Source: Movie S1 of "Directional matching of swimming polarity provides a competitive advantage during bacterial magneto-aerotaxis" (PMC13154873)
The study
The authors load cultures of the magnetotactic bacterium Magnetospirillum gryphiswaldense into flat glass capillaries sealed at one end, so that oxygen enters from one side only, and film the cells under controlled magnetic fields. Cells gather in a dense stripe, the aerotactic band, a few millimetres from the air-liquid interface (meniscus).

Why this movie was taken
It follows up a side observation made when the fluorescence lamp was used. Wild-type cells, grown beforehand in zero magnetic field, are filmed in a northern-type field (NF setting). Single panel, dark-field, so cells appear bright on black with no fluorescent marker; 20x objective (200x magnification), recorded at 25 fps. Dark-field light stays on throughout; blue light (GFP filter set) is added between 5 s and 35 s. The meniscus lies to the right, outside the view. Yellow triangles at the top are fixed reference marks, apparently at the band's starting position. No clock or scale bar is visible in the frames supplied.

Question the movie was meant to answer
Do the cells or the band respond to switching blue light on and off, and if so, how and when?

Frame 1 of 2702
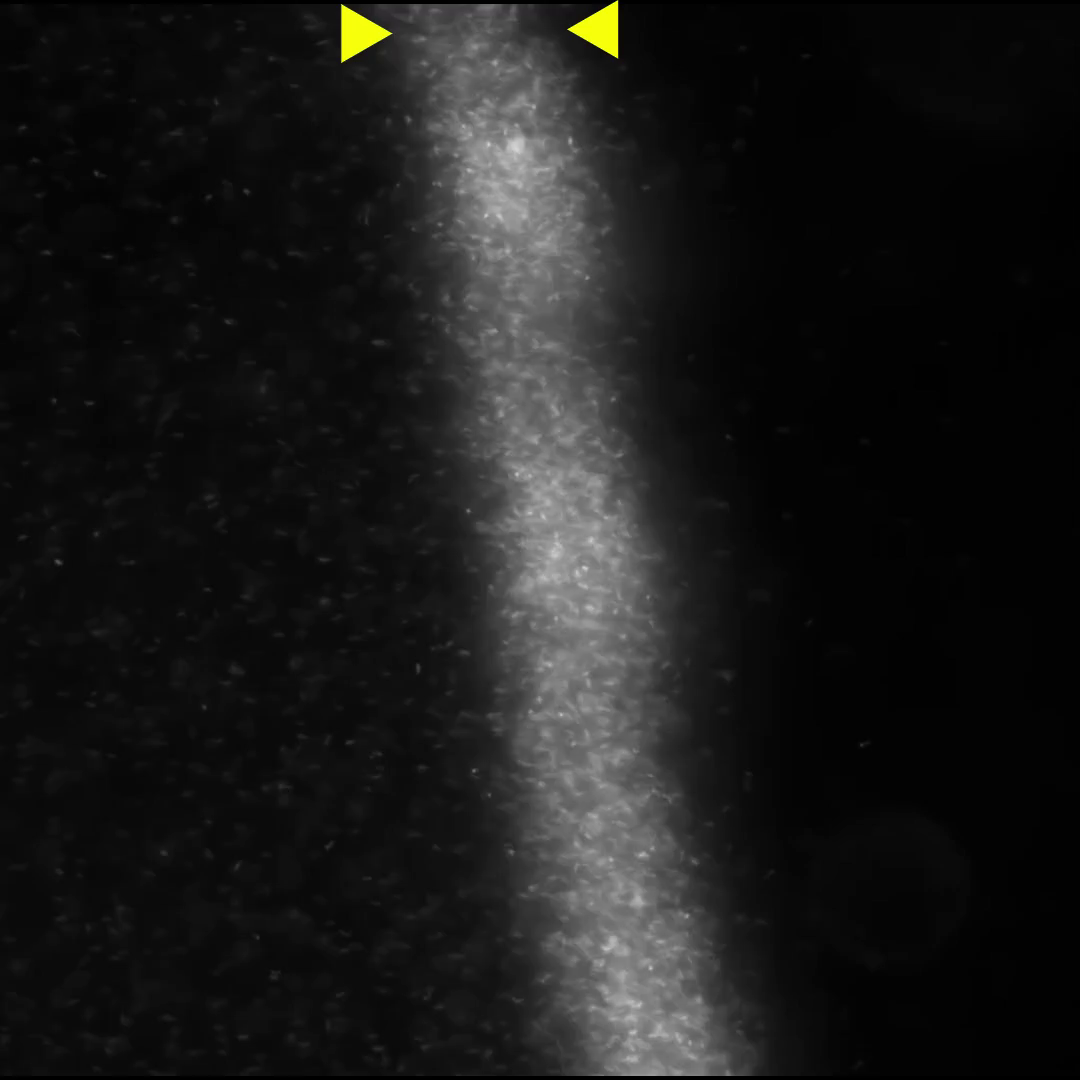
The aerotactic band is a crowd of *Magnetospirillum gryphiswaldense* holding itself at a preferred, low oxygen level. Oxygen diffuses in from the meniscus while the cells respire it away, so the population helps build the gradient it navigates. Other work shows that these spirilla carry a flagellum at each pole and reverse swimming direction when oxygen becomes too high or too low, with chemoreceptor signalling through a Che pathway controlling the reversals. Their chain of magnetite magnetosomes passively aligns the body with the field, reducing the search to roughly one axis. Because these cells were grown in zero field, the population was probably not selected for one swimming polarity.

Before blue light, the band is compact and sits between the reference marks near its upper end. Many scattered cells occupy the oxygen-poor side away from the meniscus, but only a few lie on the oxygen-rich side, suggesting that cells turn back efficiently there. Many cell streaks lie roughly across the band, consistent with alignment along the gradient, though one frame cannot show swimming direction.

The test is whether blue light disturbs this balance, either by acting on a light-sensing or redox-sensing pathway or by altering respiration and hence local oxygen. This frame provides the baseline.

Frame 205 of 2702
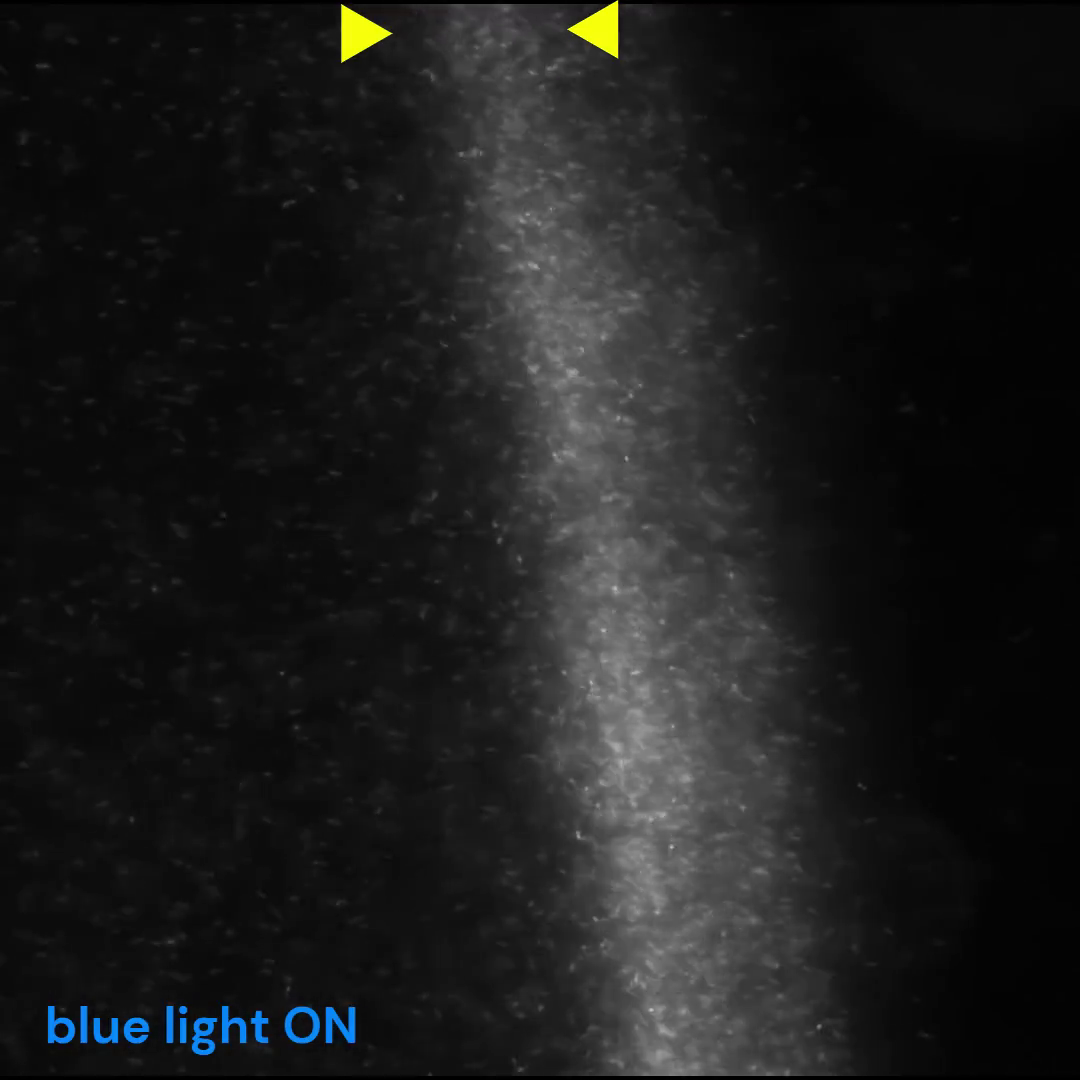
About half a second after blue light comes on, the cells break the balance that kept the band compact and surge toward the meniscus. Before the light the band shows no net shift toward the meniscus, although dense patches already slide along its length toward the lower end at roughly two cell lengths per second, so its cells were never evenly spread. After switch-on the oxygen-side edge moves first and advances as a broad front of dispersed cells; the oxygen-poor edge follows a few tenths of a second later and less far, with a denser ridge trailing. This points to net displacement rather than symmetric loosening, and to a response that is not the same in every cell. Dimming of the core is consistent with the crowd being diluted.

A rapid, directional advance suggests active swimming. Probably, cells heading up the oxygen gradient stop reversing at their usual limit, although individual tracks are needed to show this. Light may act on a photoreceptor or a redox sensor: in other work an FAD-binding receptor complex, CetBA2, drives this species away from oxygen, absorbs near 450 nm, and its loss places the band nearer the meniscus (PMC12442639). Light could also perturb electron transport so that cells sense too little oxygen, or consume oxygen photochemically. A simple block of respiration that raised local oxygen should instead push them away from the meniscus.

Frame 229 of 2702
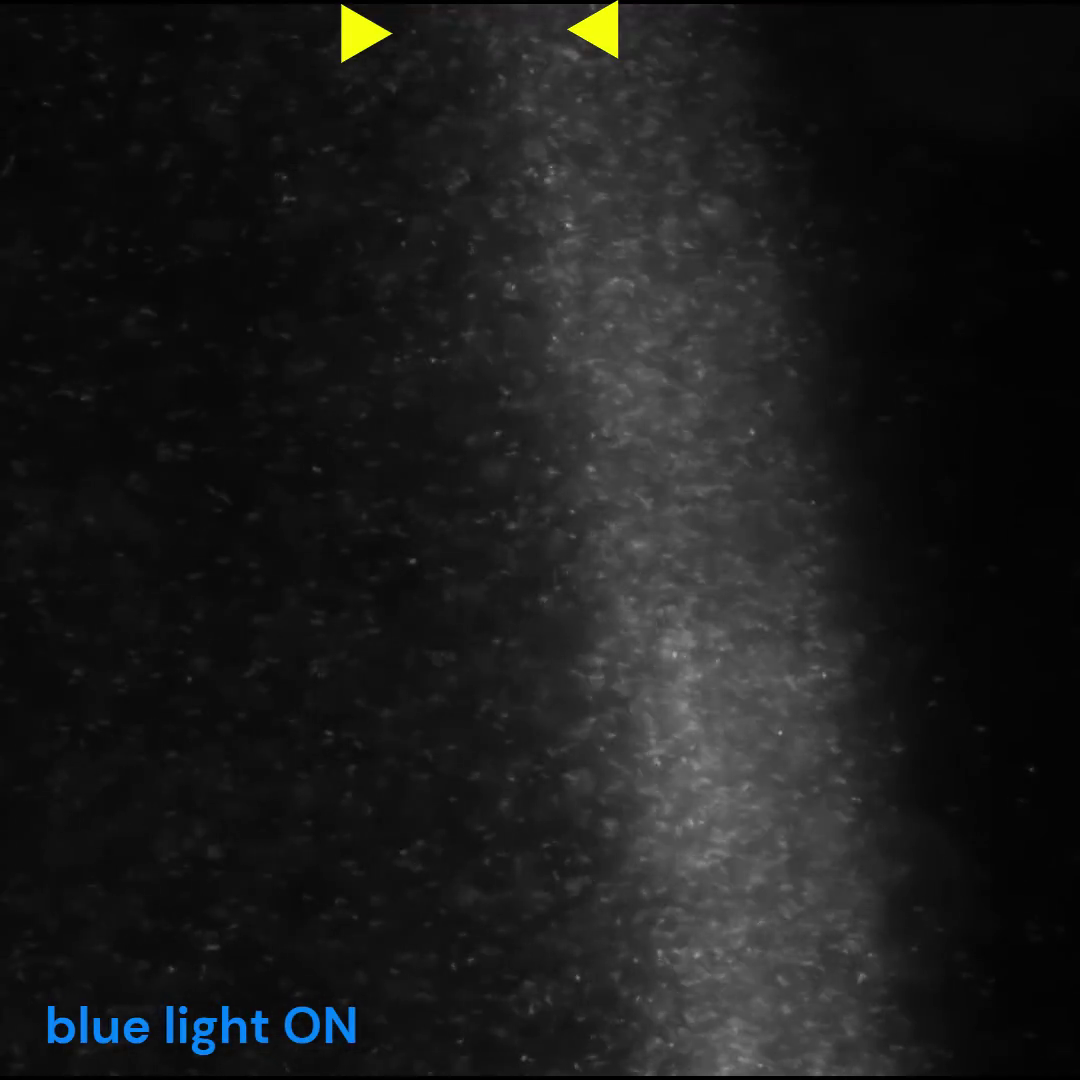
The whole band is now moving toward the meniscus, because the cells that lagged in the dense ridge are joining the advance. Over about 0.8 seconds, the oxygen-poor edge moves at roughly two thirds the speed of the oxygen-side front, so the crowd is still widening, though less sharply than at the start. The ridge thins and spreads into an even crowd, most completely near the upper end, while a remnant persists lower down. Cells probably join at different times or swim at different speeds, blurring the peak.

The front advances about five to seven cell lengths per second, which swimming can readily supply. It stays fairly well defined, with few cells beyond it. Either the cells started together and swim at similar speeds, or they still reverse, but at a limit displaced toward higher oxygen; these frames cannot separate the two. Scattered cells remain on the oxygen-poor side, including some just behind the rear edge, so not every cell has been carried along.

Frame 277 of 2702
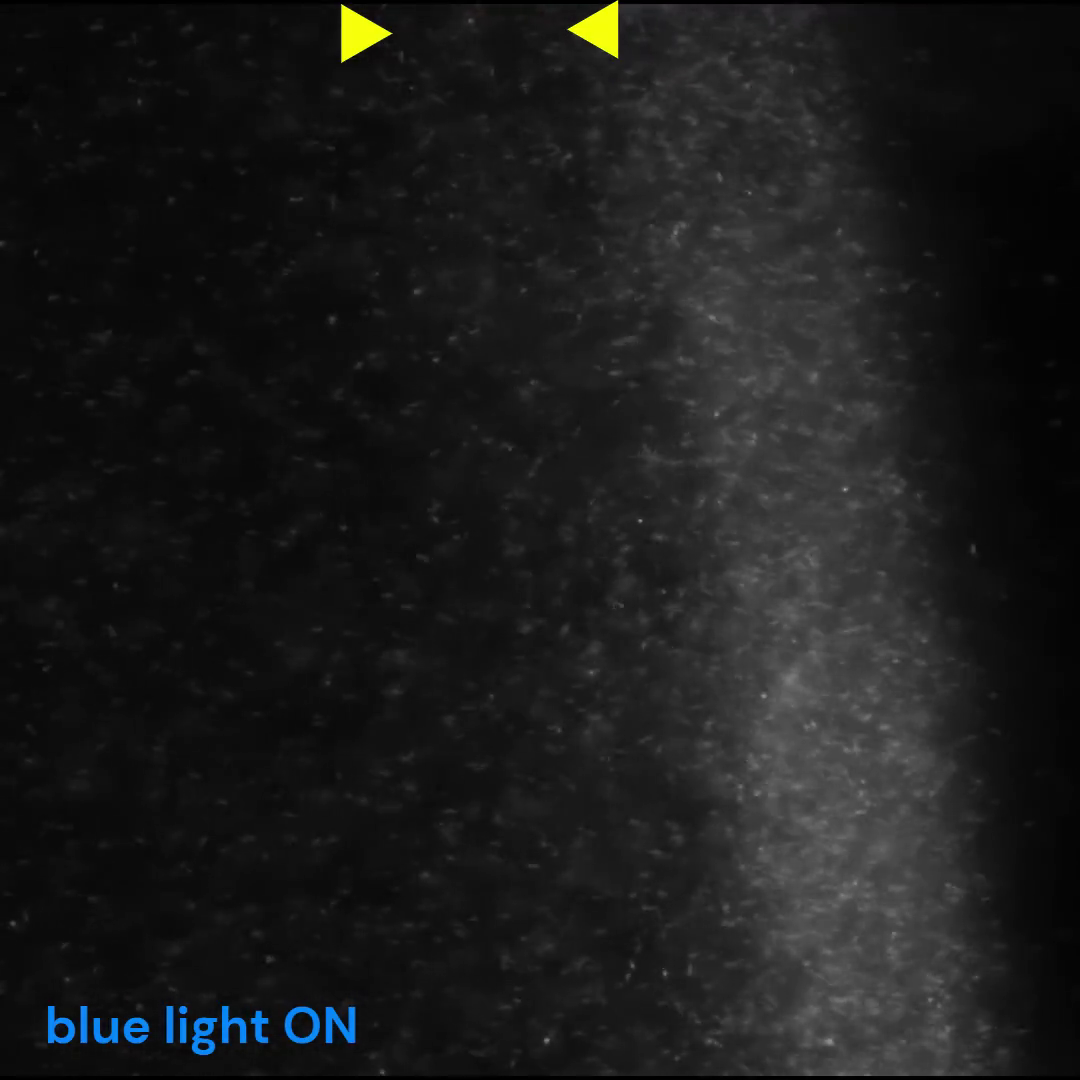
The advance has become a translation of the whole band, which moves toward the meniscus as one loose sheet. Over 1.6 seconds the oxygen-poor edge moves slightly farther than the oxygen-side front, so the rear has begun to catch up and the crowd stops widening; it now lies wholly beyond the marks. The front has barely slowed, so the cells have not yet settled at a new preferred position under blue light.

This coherence refines my earlier guess. If light only stopped reversals, cells heading both ways should split into two crowds, but no comparable sheet moves toward the oxygen-poor side. Probably cells swimming away from oxygen still turn back, while those heading toward it run on. A bias from magnetic polarity is not required, because ΔmamAB cells, which lack magnetosomes, make the same shift in a companion movie of the study; an outward-moving oxygen gradient could contribute. Cells remain strewn behind the band, so some lag, reverse or respond weakly. The denser lower crowd persists but is more evenly spread, consistent with small differences in swimming speed.

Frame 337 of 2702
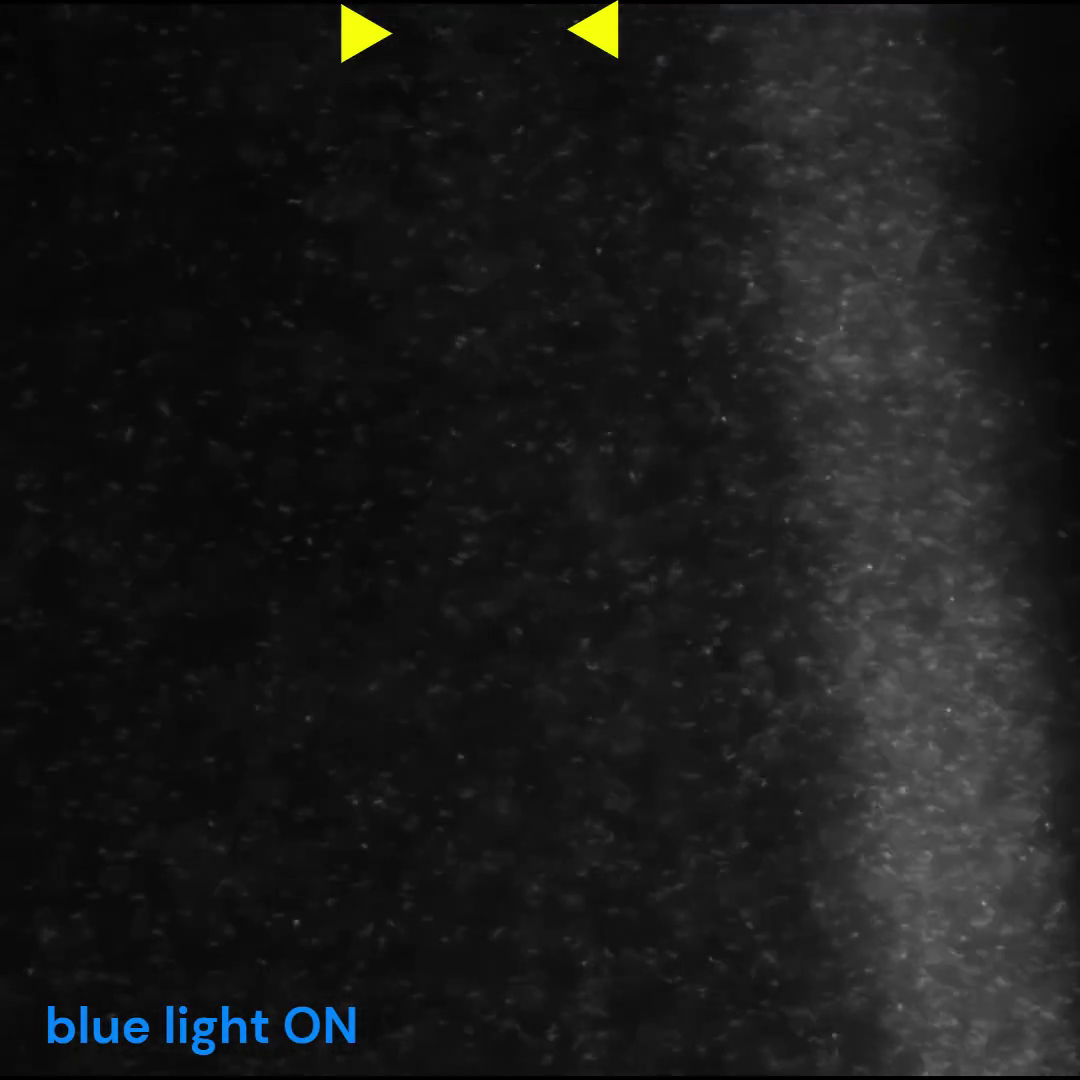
The band keeps moving toward the meniscus, but its oxygen-side front is slowing while the rear is not, so the crowd is drawing together again. Over 2.0 seconds the oxygen-poor edge advances about 40% farther than the front, and the band narrows along its whole length.

This narrowing is informative. Cells running independently without reversing should gradually spread apart unless their speeds were closely matched; they should not gather. A leading edge that slows while the rear catches up suggests that cells meet a new upper oxygen limit and turn back there, while those behind still climb. This favours reversal limits that have moved outward, whether through a light-altered oxygen response or an oxygen gradient that is itself shifting; individual tracks are needed to decide.

The remnant of the dense ridge has nearly dissolved into the sheet, indicating continued mixing. Sparse cells remain across the abandoned oxygen-poor side, with no second sheet forming there. The lower front is nearing the edge of view, so its eventual stopping point could be missed.

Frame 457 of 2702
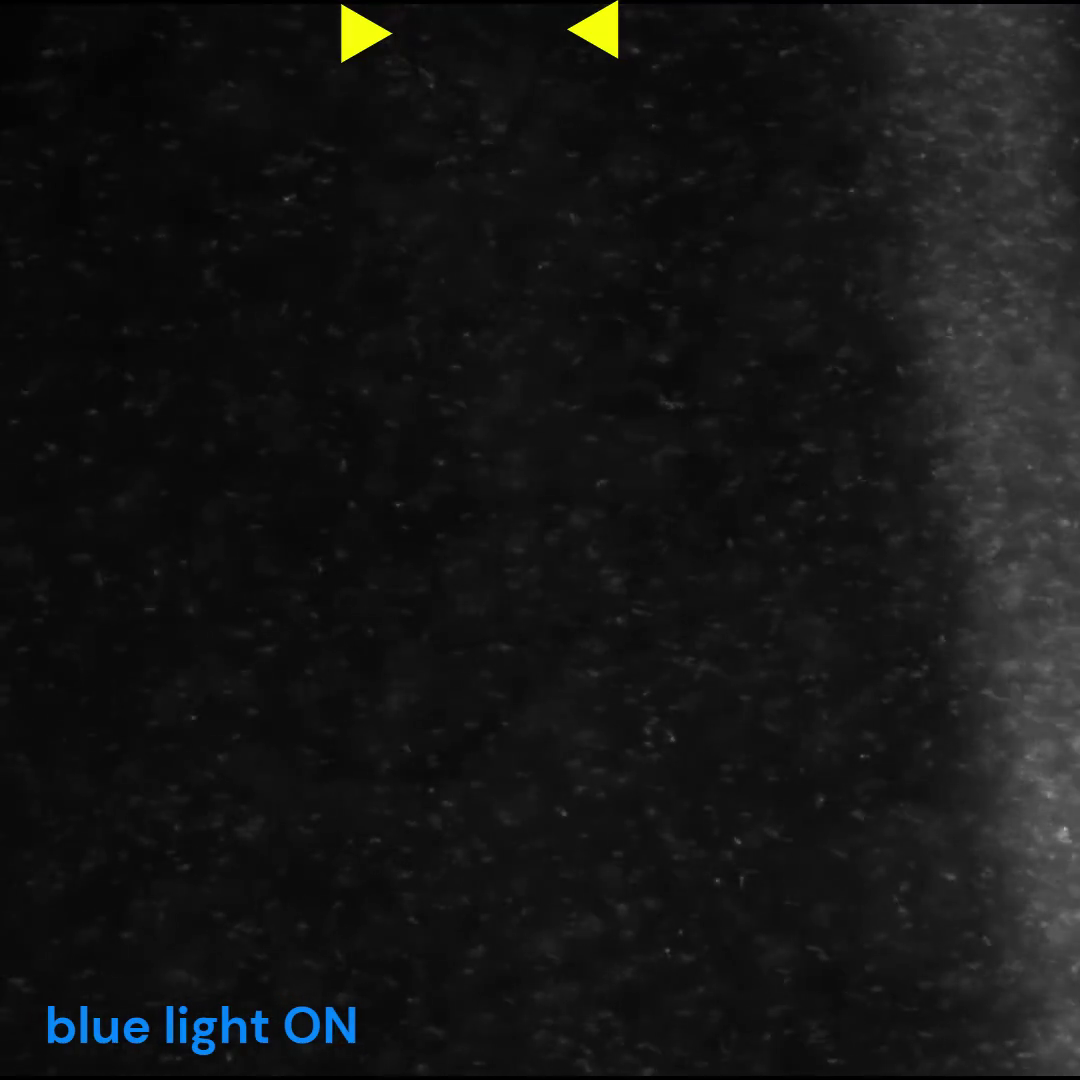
The cells keep migrating toward the meniscus as a cohesive band, but their collective drift has slowed. Over 4.0 seconds the oxygen-poor edge advances evenly at about three cell lengths per second, well below its earlier pace. The oxygen-side front moves slightly less near the upper end, so the band there narrows a little further; lower down the front has left view.

A slowdown with gathering rather than spreading favours cells still reversing at both edges of a moving zone over cells simply running outward. Cells also look sparser just behind the oxygen-poor edge, as if stragglers have caught up or turned back into the band. Probably the preferred oxygen position is still shifting but nearing a new balance, because either the light-altered response is adapting or the gradient is readjusting.

Scattered cells persist across the abandoned region without regrouping there while blue light stays on, and no stopping point is visible yet.

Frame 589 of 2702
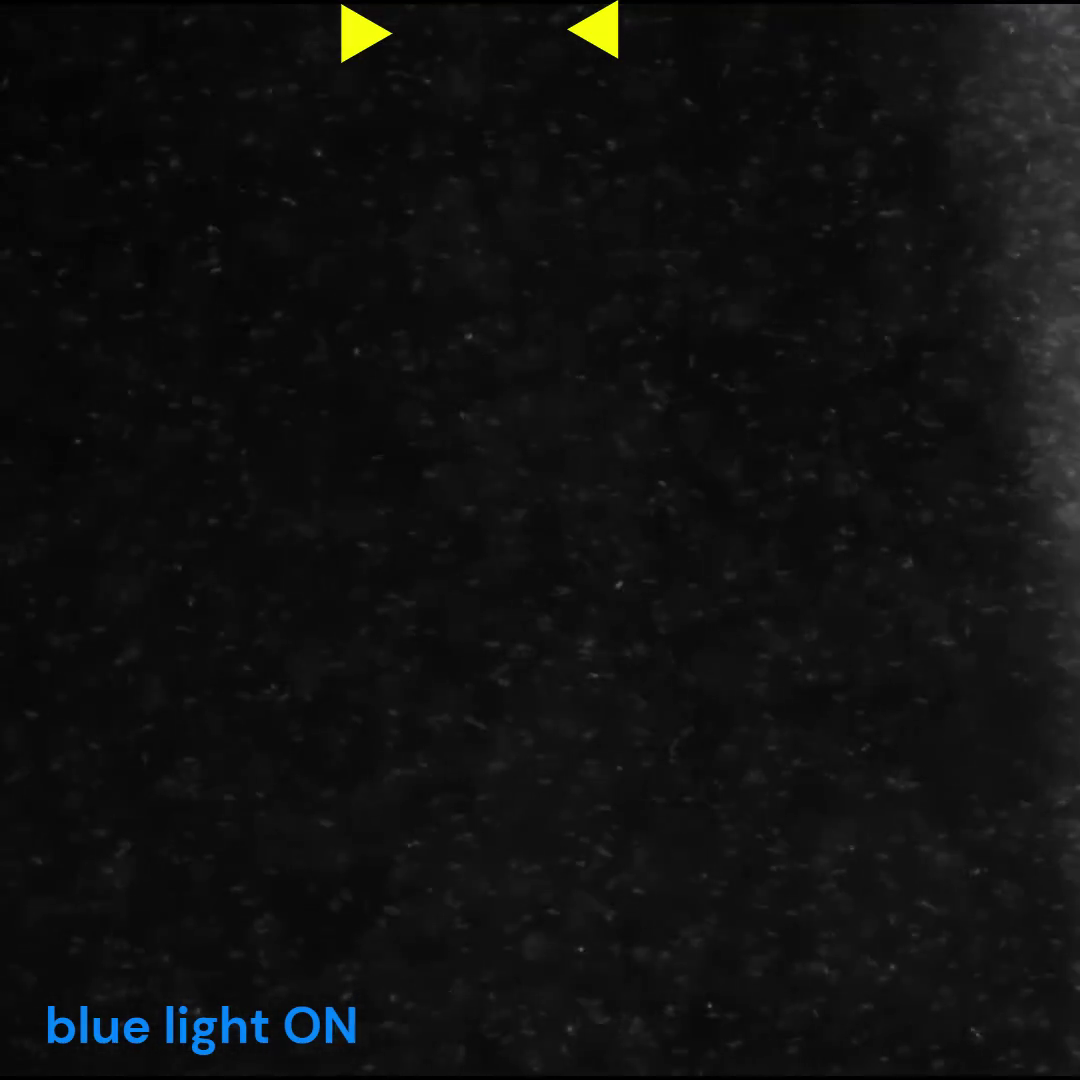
The cells are still shifting toward the meniscus under continuing blue light, so the population has not yet adapted enough to stop or turn back. Over 4.4 seconds the band's oxygen-poor edge keeps advancing at a slow pace, well below the first surge, and the lower part of the band leaves view while its upper part lags behind.

The edge now moves only about two cell lengths per second. In other work this species swims at about 16 to 22 µm per second around the band (PMC4077765), probably several times faster than this drift, so the drift is probably the net result of back-and-forth swimming around an outward-moving preferred oxygen level, rather than straight runs. That strengthens the earlier reading of a shifting reversal zone, whether light resets the cells' oxygen response or oxygen itself is redistributing.

The scattered cells across the abandoned region form no second band, but they are not idle: on average those that move head toward the meniscus at about three or four cell lengths per second, with little movement the other way. They probably swim up the oxygen gradient and trail the band. With the oxygen-side front out of view, band width can no longer be judged.

